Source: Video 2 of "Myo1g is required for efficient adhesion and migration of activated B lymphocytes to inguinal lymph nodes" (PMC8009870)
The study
The authors compare activated B lymphocytes from wild-type and Myo1g-/- mice, in living mice and in vitro, to test what this myosin does in adhesion, cell shape and migration.

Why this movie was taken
It is part of the intravital microscopy of the inguinal lymph node of an anaesthetised wild-type host mouse. The node was injected with the chemokine CXCL13 one hour before. B cells activated with LPS + IL-4 and labelled with Hoechst 33342 (bright in this greyscale view) were then injected through the carotid artery, and venules of the node were recorded (40x objective). Single panel. By file order the donor cells are probably Myo1g-/-; a matching movie shows wild-type cells. The numbering differs between file and supplement, so the genotype is not certain. Frame interval, playback speed and scale are not given; 'clideo.com' is a video-editor watermark.

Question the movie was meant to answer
How do the labelled B cells behave in the venules of the lymph node: do they pass through, roll, stop or leave the vessel, and how fast do they move?

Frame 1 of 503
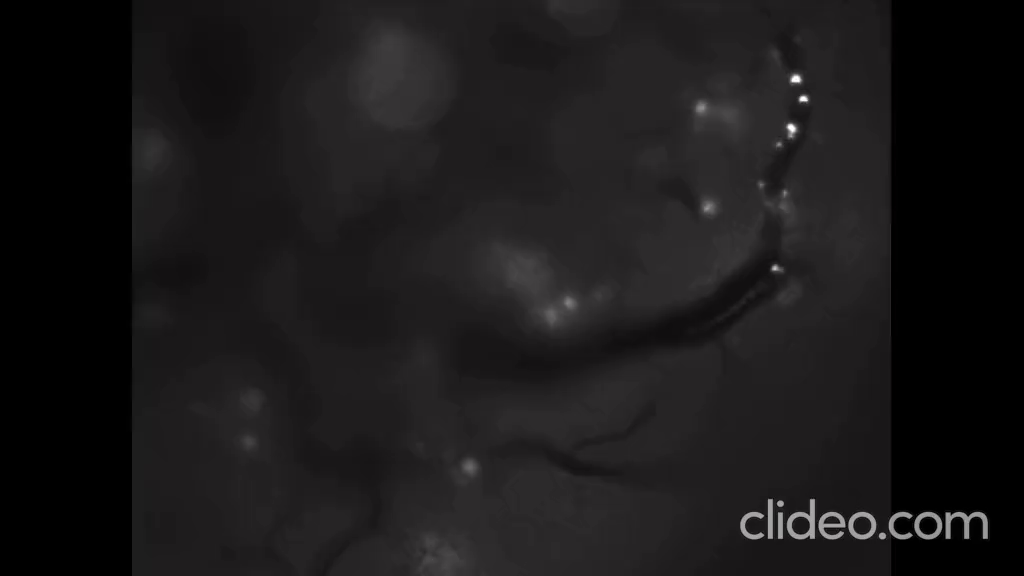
Activated B cells are being carried by blood through the venules of a living lymph node, where the vessel wall can capture them. The vessels stand out as dark branches, probably because blood absorbs light and lacks dye, while Hoechst bound to donor DNA marks the injected B cells by their nuclei. In node venules generally, selectins and integrins let lymphocytes tether and roll; chemokine on the endothelium then activates integrins such as LFA-1, so that cells arrest, crawl and cross the wall. CXCL13, injected an hour earlier, should favour arrest through CXCR5, if these LPS + IL-4 blasts still carry enough of it. Myo1g links the plasma membrane to cortical actin, and its loss lowers surface CD44 in B cells [PMC5732150], so it could alter how firmly a cell grips the endothelium under flow; the donors here are probably Myo1g-/-, though not certainly.

Several B cells already occupy the narrow upper venule, strung along its edges, and another signal, slightly two-lobed, sits where it joins the wider curved vessel. Their compact, unstreaked shapes and position near the wall fit rolling or adhesion, but one frame cannot separate these from transit. A faint streak inside the wide venule is probably a cell carried fast in the blood. The blurred cells away from this vessel may lie in deeper vessels or in tissue, so they are not evidence of exit.

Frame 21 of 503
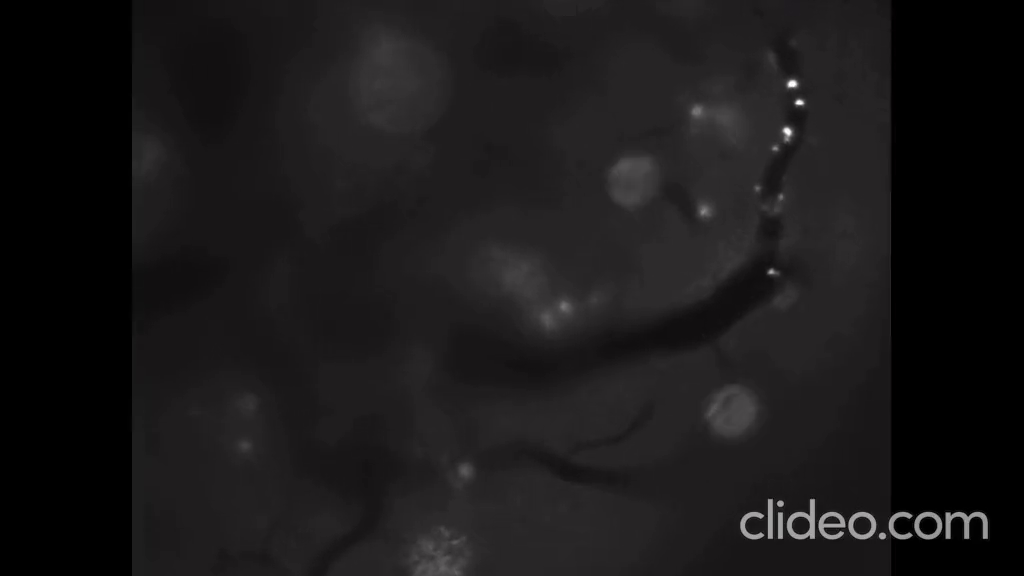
The B cells in the upper venule are held firmly: each keeps its place on the wall and its spacing from its neighbours, apart from a small drift shared with the whole tissue. The same holds for the signal at the junction. This favours arrest over rolling or transit, probably through integrins binding endothelial ligands strongly enough to resist the flow, though the adhesion molecules are not visible here.

Other cells still travel. A bright cell shows for a single frame in the narrow venule just above the junction, and faint streaks recur in the wide venule, so blood is carrying some cells past this wall quickly. Another appears beside the stationary cell at the small side vessel, passes it over about ten frames and moves away along that vessel's line, so the passage is not blocked. It is slow enough to follow, which fits rolling or slow flow. A further cell emerges below the wide vessel. The broad discs of these last two reflect defocus at a different depth, not swelling. No cell has visibly left a vessel.

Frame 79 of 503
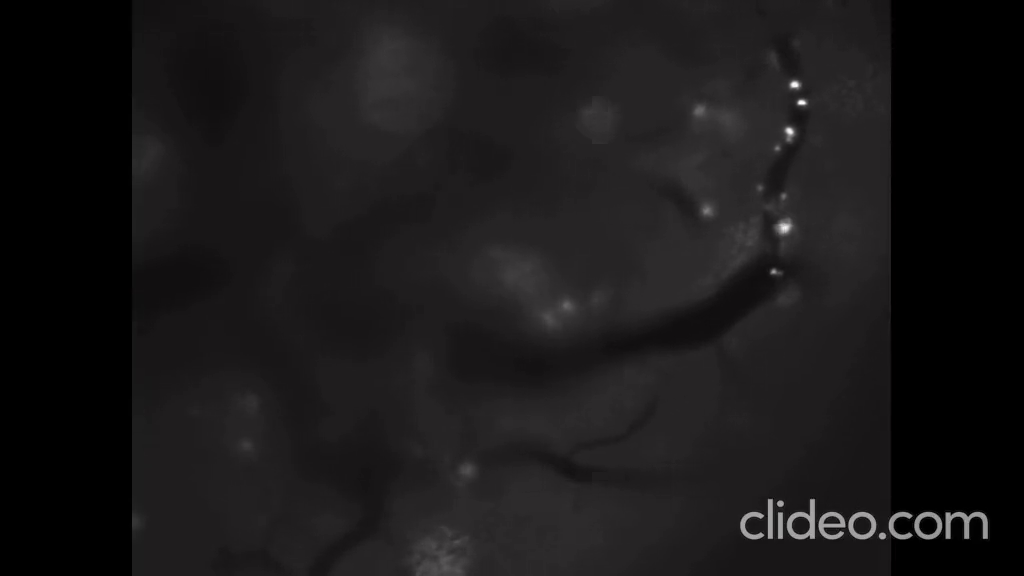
The venule wall holds its captured cells fixed while newcomers split between fast passage and at least a short hold. The upper string of B cells and the junction signal keep their places, which strengthens the case for firm arrest. A bright cell appears at the outer wall beside the first residents, and two frames later one lies at the junction before vanishing. If this is one cell, it travels far too fast for rolling, and it gives the first sign that the narrow venule drains toward the junction. Late in the interval another cell appears in the narrow venule just above the junction and then keeps its place on the wall to the end, about ten frames. That fits tethering, perhaps the start of arrest, but it is too short to prove integrin locking.

Other small vessels seem to feed the same wide venule: one cell comes in from outside the junction and is then drawn into a streak along the vessel, and the defocused cell below moves up to its edge and is gone. The newcomers look larger than several tiny held spots, some of which might be labelled fragments rather than whole cells. The faint mottling beside the junction may be compression residue or a defocused cell, so it is not evidence of exit.

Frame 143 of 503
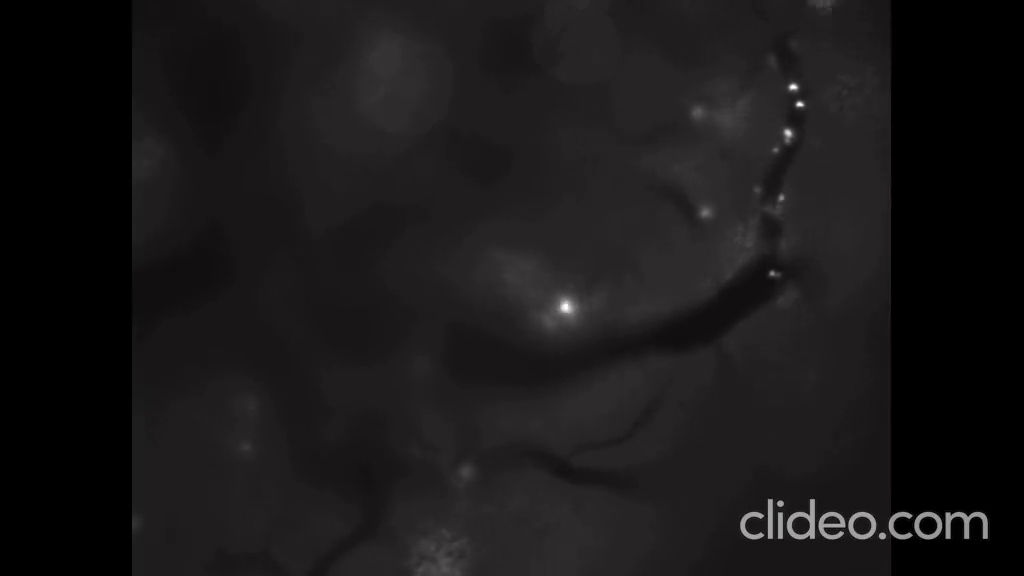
Tethering in the narrow venule proves reversible: the cell held above the junction slips free, and a fresh arrival rolls the whole length of the vessel. The held cell keeps its place for about eighteen frames in all, then creeps, speeds up and reaches the junction, so it was delayed rather than arrested. Meanwhile a bright cell enters at the far end and can be followed without a gap through the string, taking nearly thirty frames to reach the lower residents. It stops beside them for about five frames, then covers the remaining stretch to the junction in three. A further cell passes through the middle of the string soon after and is lost.

This settles the direction of travel, from the far end toward the junction, as expected if a small venule drains into a larger one. Slow stretches, stops and sudden jumps by one cell fit rolling on short-lived bonds better than steady slow flow. No newcomer adds to the string.

Beside the wide venule, bright cells come one after another along what is probably a deeper vessel, pass two dim stationary cells and blur away on the far side. The latest is slowing and now overlies one of the dim cells; whether it stops is unclear, and exit is still not seen.

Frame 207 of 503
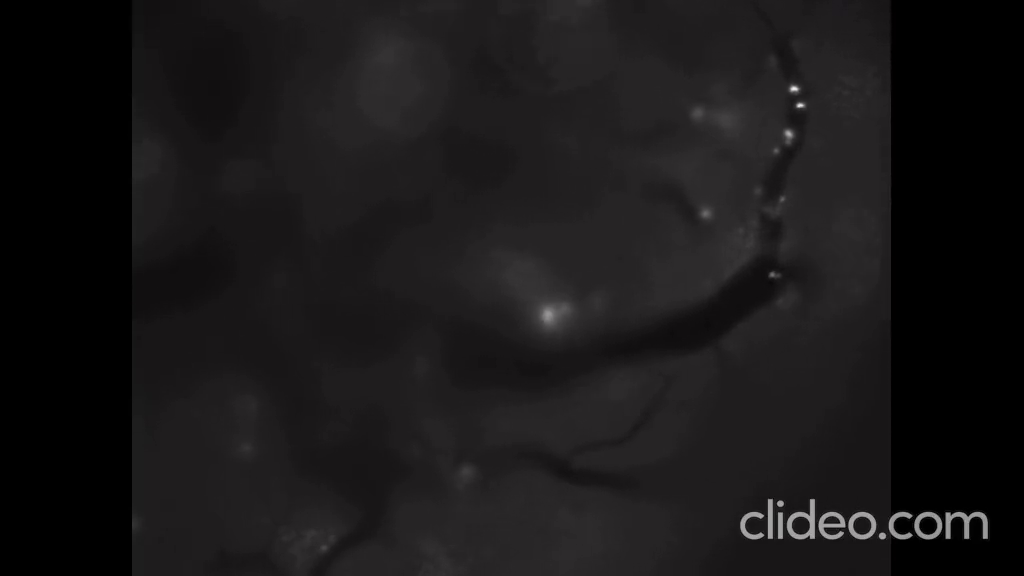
Firm adhesion stays selective: the narrow venule holds its old residents while new arrivals slip past, but beside the wide venule one B cell is captured. The bright cell I saw there earlier did not stay. A second cell then comes down the same path, slows over about eight frames, passes over one dim resident and stops at the other, where it keeps its place through the rest of the interval, even as a small cluster arrives alongside and disperses. Because the arrival can be followed into the stop, refocusing of the dim resident cannot explain it; integrin-mediated arrest at a sticky patch of endothelium can.

In the narrow venule, two cells roll in tandem toward the junction, one behind the other, at similar speed; the rear one had paused about five frames near the far end. Both leave at the junction and the string gains no member. Later another cell crosses the same venule in about three frames and becomes a streak in the wide one. Blood here can therefore carry cells many times faster than the tandem pair moved, so simple slow flow is a poor explanation for the pair, and selectin-type tethers that break before integrins lock are more likely. None visibly exits.

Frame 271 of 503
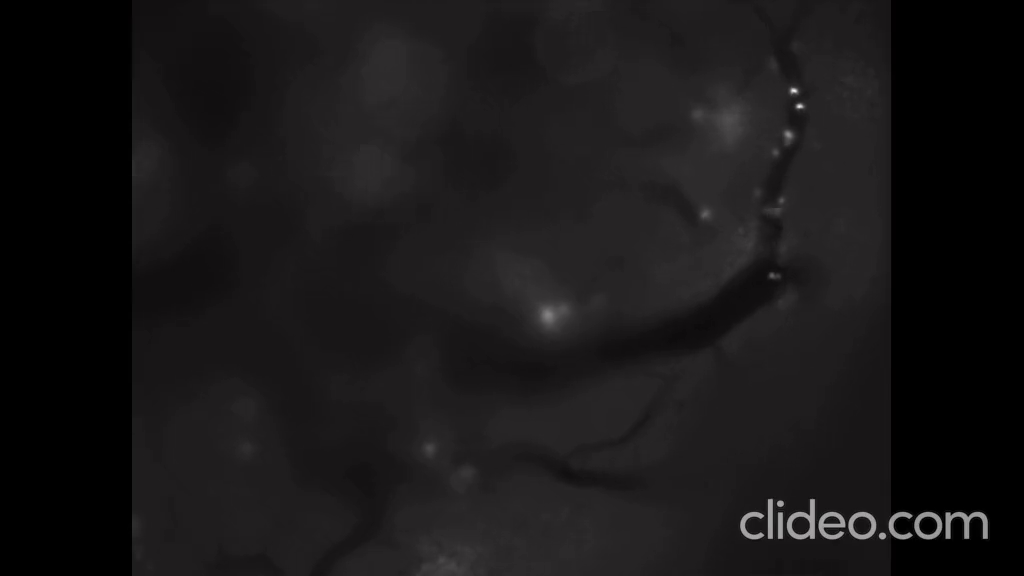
Firm arrest is gaining ground outside the narrow venule. The B cell captured beside the wide venule has now kept its place through a second whole interval, so I read it as stably adherent, probably in a slightly deeper vessel. A new cell also appears over two or three frames near the small lower vessels partway through and stays put to the end, next to an older dim resident. Another cell briefly joins that resident and leaves. Neighbouring cells thus meet different fates, probably because integrin activation or endothelial ligand varies from cell to cell and patch to patch.

The narrow venule is quiet by contrast: its string neither gains nor loses a clear member, and no newcomer can be followed through it, so delivery of labelled cells to this branch is uneven over time. Fast transit continues elsewhere. A long bright streak runs along a peripheral vessel within one frame, a fainter one marks the thin lower branch, and a short bright one follows the edge of the wide venule; these are probably cells carried too fast to tether. Diffuse glows that shift and brighten beside the narrow venule probably come from cells in deeper vessels. No exit is visible.

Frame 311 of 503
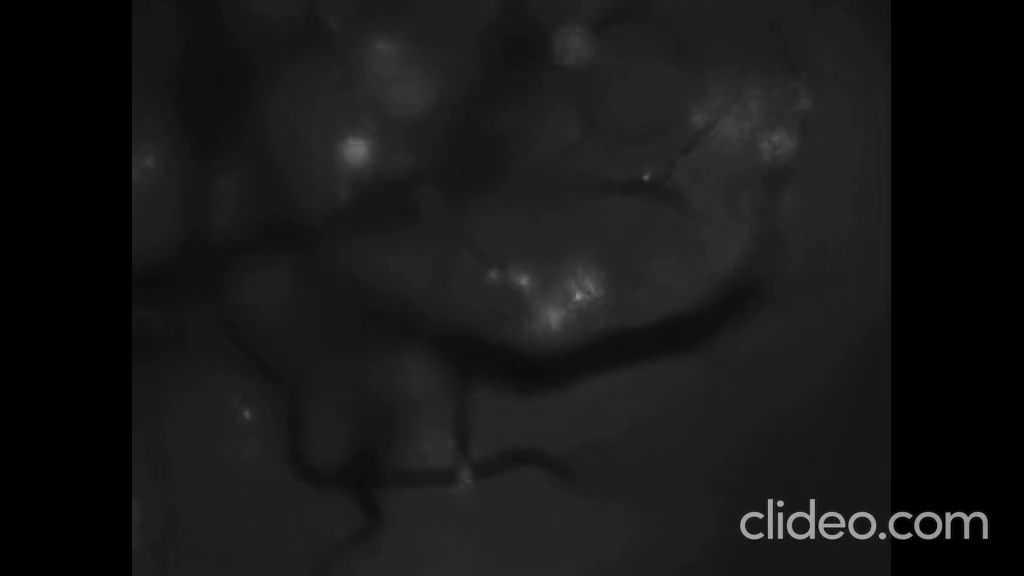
The captured B cells hold through this interval while cells keep passing, and a change of focus then shows that vessels lie at several depths. The string, the junction signal and the cell arrested beside the wide venule stay put. A bright cell comes in from outside the junction and is swept along the wide venule as a streak, and a long streak again marks a peripheral vessel. Near the small lower vessels a bright cell drifts slowly, lies beside the older resident for several frames and is gone, again a contact too short to become arrest. A cell travelling beside the string curves up to the narrow venule's far end, enters it and reaches the first residents, so what looked like a glow outside the string is probably a deeper vessel feeding it.

The string's later blurring is not detachment, because its vessel blurs too: the view first jumps briefly to another depth and back, then slides over several frames to a deeper plane. There the older dim resident sharpens at a branch point of a venule network, so it was probably lodged inside a vessel. Beside the wide venule the arrested cell spreads into speckle as focus leaves it, while a new bright cell approaches and two sharp spots appear in a thin vessel nearby. No crossing is visible.

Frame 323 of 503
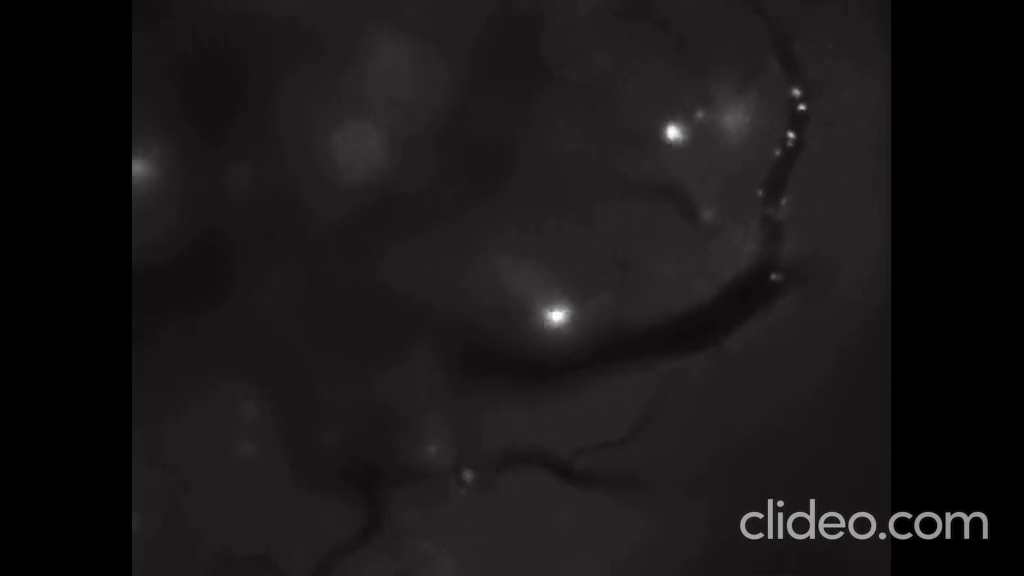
The captured B cells are still gripping the wall: once the focus goes deeper and returns, the narrow venule's string and the junction signal reappear in nearly their former places. Their disappearance was therefore optical and their arrest survived continued flow, as integrin-mediated adhesion would. The cell arrested beside the wide venule also comes back in its old place, and one remains at the lower branch point.

The deeper view shows B cells strung along another small vessel and compact bright cells beside a large one, so accumulation is not limited to the first venule, although a few frames of viewing cannot prove arrest there.

The bright cell that was approaching beside the wide venule creeps toward the arrested one, moving only a little over five frames, and then covers it, so that a single bright spot remains. This slow approach along the path used by earlier cells fits rolling, or a short tether at a sticky patch; whether it stays is not yet clear. Another bright cell appears late beside the string's venule, on the feeding path seen before, and is probably newly delivered. No exit is visible.

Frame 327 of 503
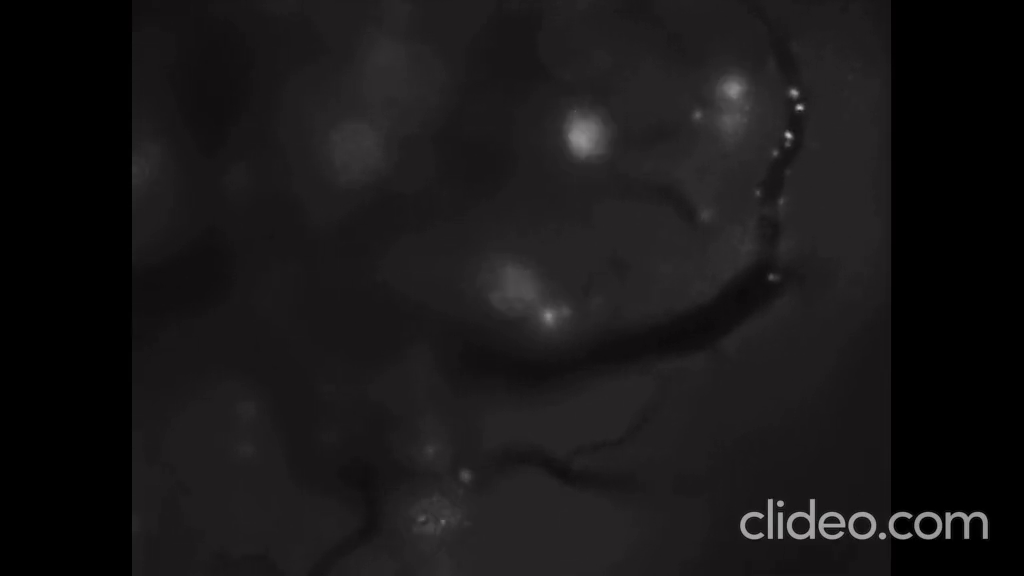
The B cells are showing three speeds at once, as expected if wall contact, more than blood flow alone, sets how fast each one travels. The string and junction cells stay arrested. Two bright cells move slowly enough to follow: one passes a small fixed spot and advances unevenly toward the string's venule, while the other draws away from the wide venule. Both blur as they go, probably because their vessels dive deeper. Jerky slow motion fits rolling, though slow or pulsing flow remains possible. Faint streaks along the thin lower branch, then along a curved path above the wide venule, probably mark cells carried freely by blood.

The single bright spot in my last note was overlap: as the traveller leaves, the resident pair reappears, supporting firm adhesion there. A large defocused cell and a speckled one near the lower vessels also appear and stay briefly, too short to prove arrest. Blurring alone is not exit, and no wall crossing is visible.

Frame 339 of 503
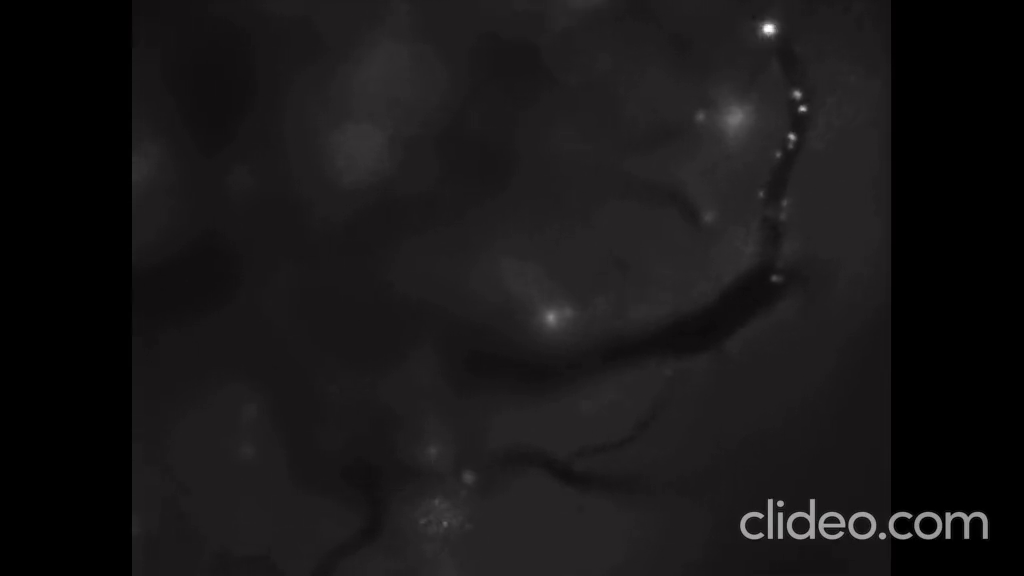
The vessel wall keeps sorting B cells by how well they grip. The string and the junction signal stay arrested, while a new bright, compact cell enters the far end of the narrow venule from a side branch and advances toward the first resident. That is the direction earlier cells took, and it again supports drainage toward the junction. Its unstreaked, trackable motion fits rolling, but slow flow remains possible and it may yet arrest.

Faint streaks inside the wide venule's lumen appear twice and are gone by the next view, probably cells carried freely by blood. The traveller near the string reaches the upper narrow venule and is lost, uncovering a defocused cell that stays and brightens. The other traveller fades away from its adherent neighbours.

I should correct my last note: the large defocused cell was not settling, because it glides steadily away and dims, probably along a deeper vessel. The speckled signal near the lower vessels persists, but adhesion there remains uncertain. No exit is visible.

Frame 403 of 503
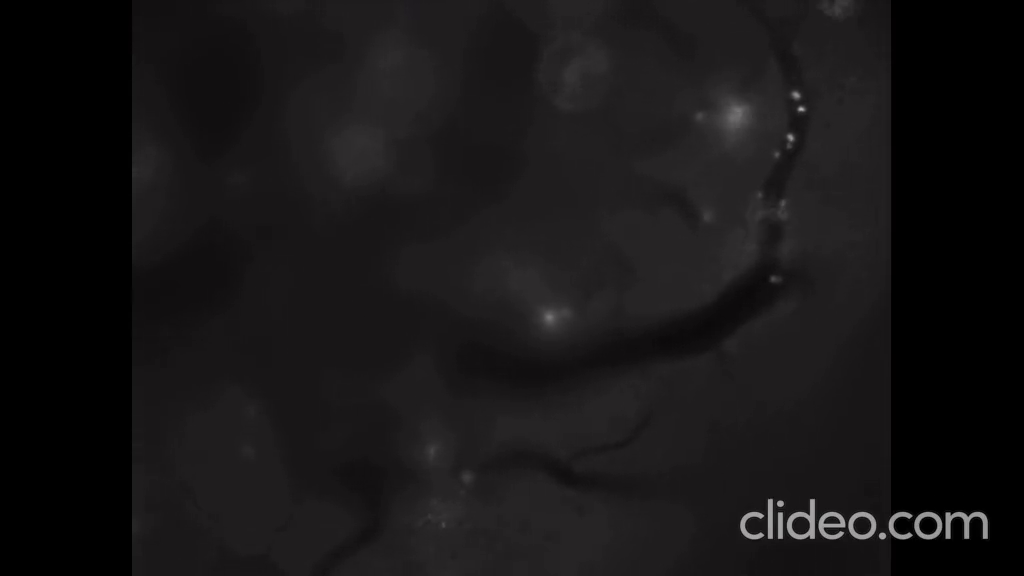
Flow and adhesion keep working against each other in the narrow venule: the string and junction residents hold, but newcomers still do not join them. The bright cell I saw entering fades at the far end without arresting; a few frames later a bright cell, perhaps the same one, passes down the lower half to the junction. Another traveller comes slowly along the deeper vessel beside the string, rounds into the narrow venule's far end, waits there for about three frames, and then passes all the upper residents in six more before it is lost. One cell can thus dawdle and run within a short distance, which fits bonds forming and breaking rather than one flow speed.

The junction gathers cells from more than one feeder. Bright cells come in from its outer side, and one of these steps on into the wide venule in the next frame; others appear from the opposite side and move along the wide venule's upper edge. This is my clearest evidence yet that blood drains that way.

A pair of large defocused cells arrives left of the string; one blurred cell then stays, probably held in a deeper vessel, though replacement by successive cells is possible. Curved streaks far from the venule suggest fast transit. The speckled signal near the lower vessels fades in place, so my hint of a settled cell there weakens. No exit is visible.

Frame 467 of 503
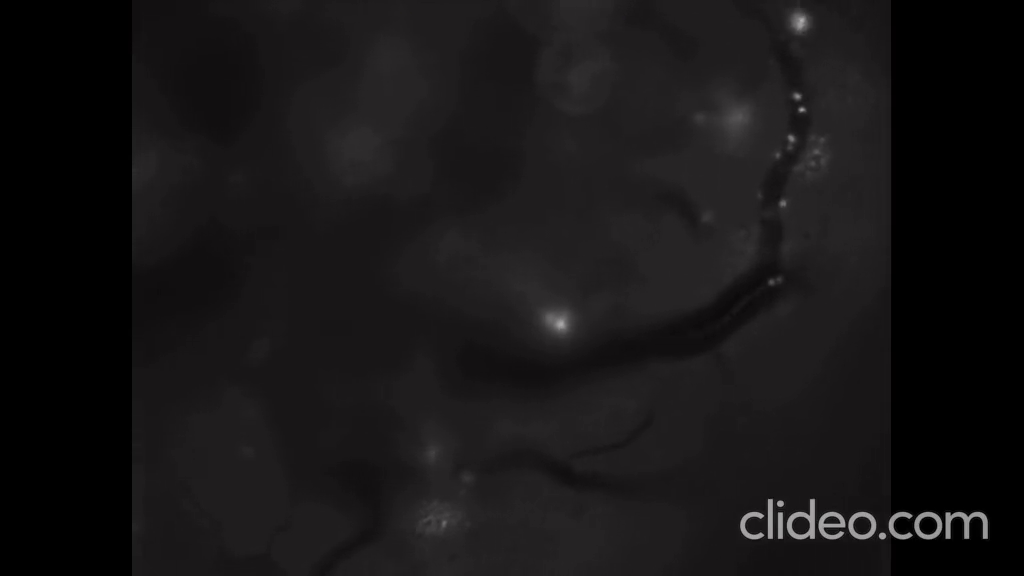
Two B cells in turn are detained at the junction and then released, while the string and the older junction residents hold. The first comes in from the junction's outer side, tightens against the wall and is gone after about eight frames; the second follows the same route, stays about as long, then slips past the residents and disappears. These are tethers that last much longer than a passing contact but fall short of arrest. The junction residents then show as two clearly separate spots. The signal was already two-lobed, so this is an old pair drawing slightly apart, not a new arrest, and the departing cell may have disturbed it.

In the narrow venule, one bright cell enters at the far end, passes the string and leaves at the junction within about sixteen frames; another has just reached the far end. Streaks in the narrow and wide venules mark probable cells swept through within one exposure. Beside the wide venule, one bright cell passes the resident pair and moves on, then a later arrival slows on the same path and settles next to them, where it has stayed for about twelve frames. This may be a second arrest at the same patch.

The speckled signal near the lower vessels returns in place and persists, so its earlier fading did not show departure. A similar patch persists outside the string's venule, but it could be an out-of-focus cell or compression residue, not evidence of exit.

